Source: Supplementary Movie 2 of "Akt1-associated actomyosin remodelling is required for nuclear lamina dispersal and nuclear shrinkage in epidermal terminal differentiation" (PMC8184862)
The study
The authors use rat epidermal keratinocytes (REKs), which differentiate spontaneously in culture once past confluence, to study how keratinocytes remove their nuclei during terminal differentiation, and what the kinase Akt1, its partner proteins and the nuclear lamina do in it.

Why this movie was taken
It is one of two live recordings of nuclei in living REKs with no drug treatment mentioned. The cells were transfected with EGFP-Lamin A (Lamin A with an N-terminal EGFP tag), a nuclear lamina protein, shown here in greyscale as a single panel. Cells were imaged at least three days after confluence on a Zeiss LSM880 Airyscan confocal microscope. The matching figure gives one image every 20 min, so the 34 frames probably cover about 11 h; no clock or scale bar is printed. Whether each frame is a single optical section or a projection is not stated.

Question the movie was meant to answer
How do the shape, size and EGFP-Lamin A signal of nuclei behave over time in post-confluent, differentiating keratinocytes?

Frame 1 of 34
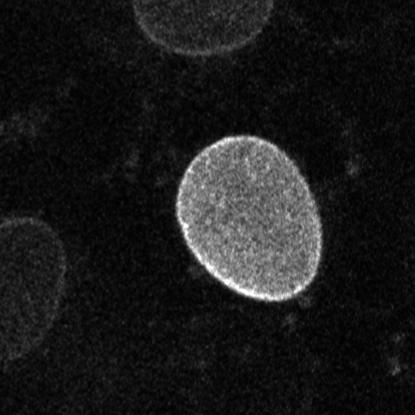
These keratinocytes are at the stage when they may be starting to dispose of their own nuclei. In the epidermis, cells moving toward the surface pack themselves with keratin, build a cornified envelope and lose the nucleus; confluent REK cultures carry out a version of this programme without added signals. The nucleus must first yield its lamina, a meshwork of A- and B-type lamins beneath the inner nuclear membrane that sets nuclear shape and stiffness and anchors chromatin. In other cells, Akt can phosphorylate lamin A and so affect its turnover, which is why the kinase is of interest here. EGFP-Lamin A lets us ask whether the lamina stays whole, deforms or is lost.

For now the central nucleus looks intact: a smooth oval with a continuous lamin rim, no blebs or gaps, and at most a slight irregularity on one flank. The rim is stronger along one side, perhaps through uneven lamina or its tilt to the focal plane. Signal across the interior probably combines nucleoplasmic lamin A with lamina above or below focus. Two neighbouring nuclei carry the same rim far more faintly, most simply because transfected cells express different amounts; dimness alone does not show that they are further along in differentiation.

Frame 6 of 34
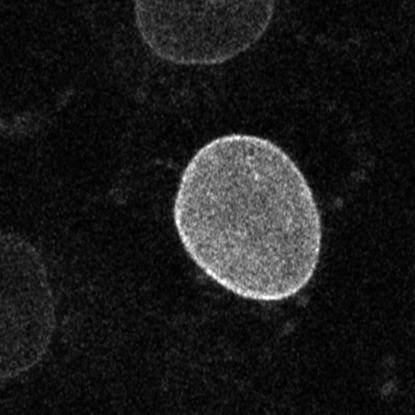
The lamina of the central nucleus holds steady over what is probably about 100 min: its outline, size and continuous rim are essentially unchanged, and the small irregularity on its flank has gone, so that was not the start of a breach. If dismantling has begun in this cell, it has not yet reached the lamina's overall structure.

Inside the nucleus, near one pole, a short lamin A-positive streak recurs in the same place, at times ending in a bright dot. It is probably a narrow fold or invagination of the envelope passing through focus. Such infoldings occur in many healthy nuclei, so it need not signal breakdown.

The neighbours are less still. Both dim nuclei shift while the central one stays put, so their cells or nuclei are moving within the layer. The nearer one also flattens along the edge facing the central cell, perhaps from local cytoskeletal or neighbour pressure, or from a change in tilt.

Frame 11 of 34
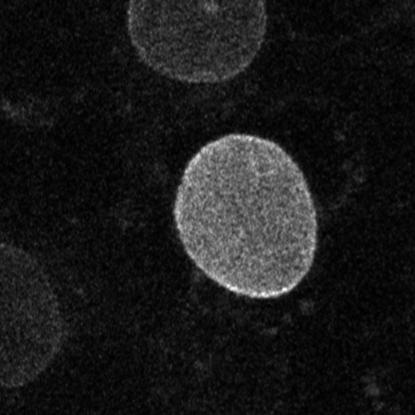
The central nucleus still keeps a closed lamina, but its rim now stands out less from the interior, most clearly along the flank where it had been strongest. Lamin A leaving the polymerised meshwork for the nucleoplasm would reduce that contrast, and Akt phosphorylation could promote this. The interior does not brighten to match, however, so a small focus or tilt change, or bleaching, is at least as likely. The outline is slightly less smooth and perhaps marginally smaller, too little to call shrinkage.

The internal streak persists near the same pole, sharpening into a short line and then appearing bent or branched. Its persistence over probably more than an hour favours a stable envelope fold over a passing lamin aggregate.

The nearer neighbour moves toward the central nucleus and its flattened edge rounds out again, so that deformation was reversible. A lamin A-positive spot enters view within it, perhaps another infolding. The other neighbour also shifts inward, consistent with continuing rearrangement in the layer.

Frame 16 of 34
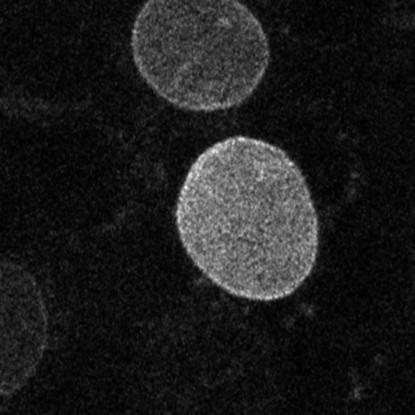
The central nucleus keeps its lamina closed and its size unchanged, so there is still no shrinkage or breach; the slight shrinkage considered earlier has not continued. Its rim now differs even less from the interior, which looks somewhat brighter than before. That makes bleaching a poor sole explanation, but it does not establish lamin A release into the nucleoplasm: a section nearer the upper or lower lamina would look the same. The fold near its pole fades and returns as a diffuse patch, fitting an infolding that drifts through focus.

The nearer neighbour begins to gain lamin A signal, its rim and interior rising by roughly half while the dimmest nucleus stays level. Rising EGFP-Lamin A or more lamina entering focus could explain this; a change in illumination would have lifted both. It also advances steadily, roughly halving the gap between the two nuclei, while staying rounded. Its lamin A-positive spot travels with it but shifts relative to the rim, and a faint streak appears, probably because the nucleus is turning or tilting. The dimmest nucleus reverses its inward drift and retreats. These movements probably reflect cell migration or cytoskeletal pulling on nuclei, not lamina breakdown.

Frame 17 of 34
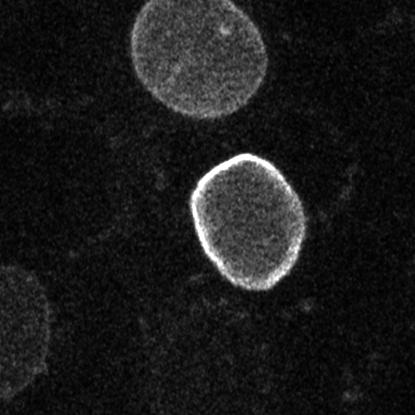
The central nucleus abruptly contracts. Within a single interval, probably about 20 min, it loses roughly a third of its area in this view, and its smooth oval becomes angular. Its lamin A rim turns bright and thick while the interior dims, yet the lamina shows no visible breach. The neighbours keep their size and show no comparable brightening, so a change in illumination or focus across the whole field is unlikely to explain the contraction.

The outline shortens by only about a fifth, too little for simple crowding of lamin A to explain so bright a rim. The lamina has probably also wrinkled, or the nucleus has rounded up as flattening tension fell, leaving steeper sides and a top and bottom farther from focus. In a human epidermal equivalent, nuclei of cornifying cells grew taller and shrank in the plane within minutes (PMC7099034). True volume loss is also possible; one section cannot separate these. Nuclear removal could begin this way, though stress or early death would look similar.

A very faint haze rises at the same moment, most strongly beside this nucleus. Some soluble EGFP-Lamin A may have escaped, but a small shift in the layer could also add haze.

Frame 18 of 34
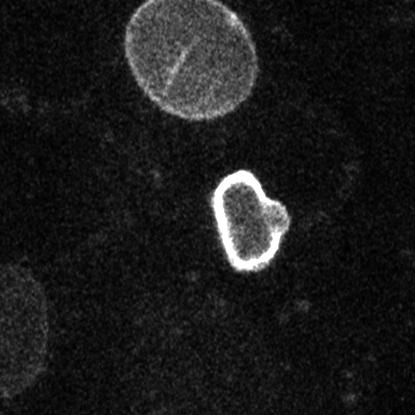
The central nucleus collapses further and its lamina now yields at one point. In this single interval it loses about half its remaining sectional area, reaching roughly a third of its size before contraction began. Rounding alone would require it to grow at least three times taller, so real volume loss, by water leaving and probably chromatin compacting, is now the likelier explanation. The lamin A rim thickens and saturates as the envelope shortens, fitting a crowded, pleated lamina.

On one flank, where the rim was already weaker, a small bleb bulges through an interruption in the thick rim. Its edge is much fainter, and its contents look continuous with the interior. Contents are probably being pushed through a thinned patch of lamina. No concentrated lamin A plume leaves the bleb, but the faint haze around the nucleus rises again, so a small leak through the envelope is possible and a closed envelope is not proven. In cornifying cells of a human epidermal equivalent, DNA leaked from the nucleus within minutes of cell flattening (PMC7099034). Developmental removal and cell death both remain possible.

The nearer neighbour keeps its size; its streak sharpens into a long line, supporting an envelope fold.

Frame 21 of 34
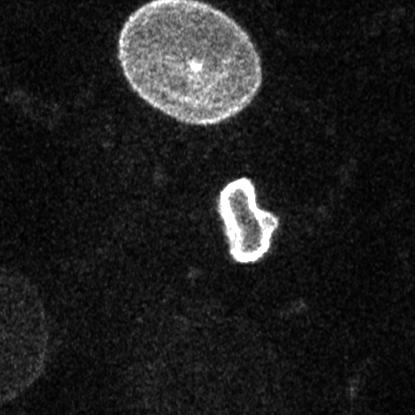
The collapse of the central nucleus is slowing, as if its contents were nearing a limit of compaction. It loses roughly a third of its remaining sectional area over probably an hour, most of it in the first 20 min, and narrows more than it shortens into a waisted rod. Its lamin A rim stays saturated and thick. A fine dark seam now splits the rim near one end, as expected if slack lamina is folding back on itself.

The bleb shrinks with the nucleus, gaining a brighter edge and a narrower link to the interior, so the thin patch was not the start of progressive rupture. Falling pressure or lamina closing around its neck could explain this. The surrounding haze stays faint, so the visible lamina is mainly being compacted, not dispersed; saturation would hide a modest loss.

The nearer neighbour does not shrink, but its lamin A signal rises through every frame, to nearly double its starting level in both rim and interior. Because its size is kept, crowding cannot explain this; new EGFP-Lamin A or more lamina in focus could. Its streaks change orientation and position between frames, and a small point on its edge appears only once. Its envelope folds are therefore less stable than I suggested, or the nucleus is turning.

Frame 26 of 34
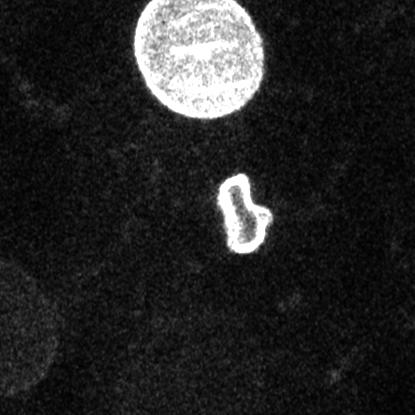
The central nucleus has settled into a compact, stable form. Over probably 100 min it shortens only slightly, keeping its waisted rod shape, thick lamin A rim and small closed bleb. Collapse was fast but disposal is not: the lamina, though compacted, persists for now, perhaps because cross-linked or crowded lamins are slow to degrade.

The nearer neighbour keeps brightening throughout the interval, in both its rim and interior, while the dimmest nucleus stays level, so altered illumination is unlikely. Only in the last two frames does the nucleus become rounder and about a tenth narrower, well after the brightening is under way, so crowding cannot be its cause. Rising EGFP-Lamin A or lamina entering focus may contribute. Its streaks widen into near-parallel bands around a persistent central spot and change orientation between frames, probably a slackening envelope folding as the nucleus turns. This could precede collapse, but the central nucleus showed no such banding beforehand, and this one still has a smooth outline.

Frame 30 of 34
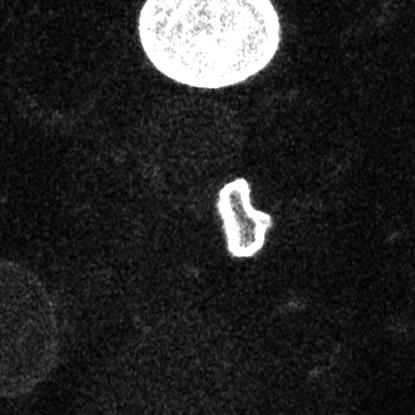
The nearer neighbour is brightening without collapsing. Over probably 80 min its lamin A signal rises step by step until much of its interior approaches saturation, while its closed outline stays smooth and becomes about a tenth wider. That reverses the narrowing I read as a possible slackening before collapse, and crowding of lamin A by shrinkage cannot explain the brightening. Rising EGFP-Lamin A, flattening that brings upper and lower lamina into the section, or a focus shift remain possible. The envelope bands first tilt into two parallel lines, then blend into the bright interior. The nucleus also retreats from the central one and partly leaves view, so its full area cannot be judged.

The central nucleus remains a compact rod with a thick lamin A rim. Its bleb stays attached but its interior becomes less distinct, probably through lamina filling in or small focus changes. The compacted lamina shows no dispersal or removal, so its disposal remains slow.

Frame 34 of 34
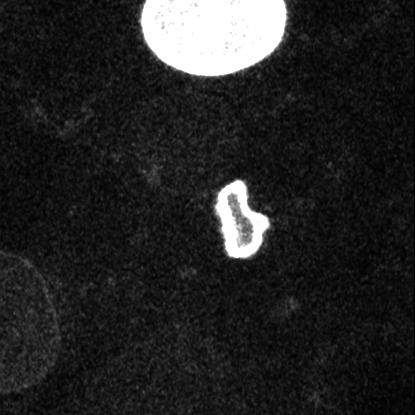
The collapsed central nucleus ends the movie as a compact remnant with its lamina still present, probably more than five hours after contraction began. Its outline barely changes, but the lamin A rim thickens inward, narrowing the dimmer interior, and the bleb fills to saturation. Folded lamina may be packing more tightly, although a small focus shift could contribute, since the dimmest nucleus's rim also sharpens. No lamin A is seen dispersing, so the movie shows rapid compaction without completed removal.

The nearer neighbour, apart from a brief dip, keeps brightening until almost all its visible area saturates. It stays large and smooth while retreating farther out of view. Rising EGFP-Lamin A or more lamina in focus remains possible; saturation now hides its internal folds. A small pointed protrusion appears on its edge once and is gone one frame later, perhaps a brief tug by the cytoskeleton or a transient bulge, without progressing to collapse. High lamin A signal alone therefore does not identify a collapsing nucleus.

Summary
Keratinocytes completing differentiation must dispose of a nucleus held in shape by its lamina. Times assume 20 min per frame. For about 5 h (frames 1–16) the central nucleus kept a closed, smooth lamina while its neighbours shifted within the layer. It then contracted abruptly at about 5.3 h (frame 17). By about 5.7 h its sectional area was about a third of the starting value, its lamin A rim was thick and saturated, and a bleb bulged through a weak stretch of rim. Water loss and chromatin compaction, with pleating of the lamina, probably explain this. Shrinkage slowed by about 6.7 h, leaving a compact rod of roughly one-fifth the original area, which eased to one-sixth and persisted to 11 h. Lamin A was mainly compacted; a faint haze that rose around the nucleus as it collapsed may be a small leak. From about 3.5 h, before the collapse, the nearer neighbour brightened continuously but stayed large and smooth. The dimmest nucleus moved without collapsing.

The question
The movie answers this partly. One nucleus stays stable (frames 1–16), collapses mostly within two intervals (frames 17–18), shrinks more slowly to frame 21 and then persists as a lamin A-rich remnant (frames 26–34). Its shape goes from oval to angular to a waisted rod with a bleb. Its rim brightens as its interior first dims. The nearer neighbour brightens without collapse (from about frame 11 to 34), so signal and size need not change together. In the paper's companion recording, a nucleus likewise brightens about sixfold from about 4 h without collapsing. Only one nucleus collapses, without a differentiation or death marker, so developmental removal is not established. Saturation and unknown optical sectioning prevent measurement of total lamin A or volume. Complete removal is not seen.

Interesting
The bleb emerged where the rim was already weaker, then stayed attached and gained lamin A signal. The lamina may have a local weak point that later closes over. I am confident of the bleb and its persistence, but not of the mechanism. The haze that rose at the same time could be leaked EGFP-Lamin A or a small focus shift. In a human epidermal equivalent, DNA leaked from nuclei within minutes of cell flattening (PMC7099034). Imaging a soluble nuclear reporter with lamin B1 and DNA, in three dimensions, would test for rupture and leakage.

The neighbour's lamin A signal rose greatly without collapse. This could reflect increased expression, slower turnover or more lamina entering focus. The brightening is clear; its cause is uncertain. Its similar onset in the companion recording hints at a shared cause, such as the reporter's expression or the culture conditions. Unsaturated z-stacks, with a second nuclear marker and a translation block, would separate these.

Collapse was fast, yet the compacted lamina lasted over five hours in almost the same place and orientation. Compaction and degradation may be separate steps, with the remnant held by keratin. The timing is clear for one nucleus; the anchoring is a guess. Longer imaging with keratin and caspase reporters, and Akt1 or protease inhibition, would test this.

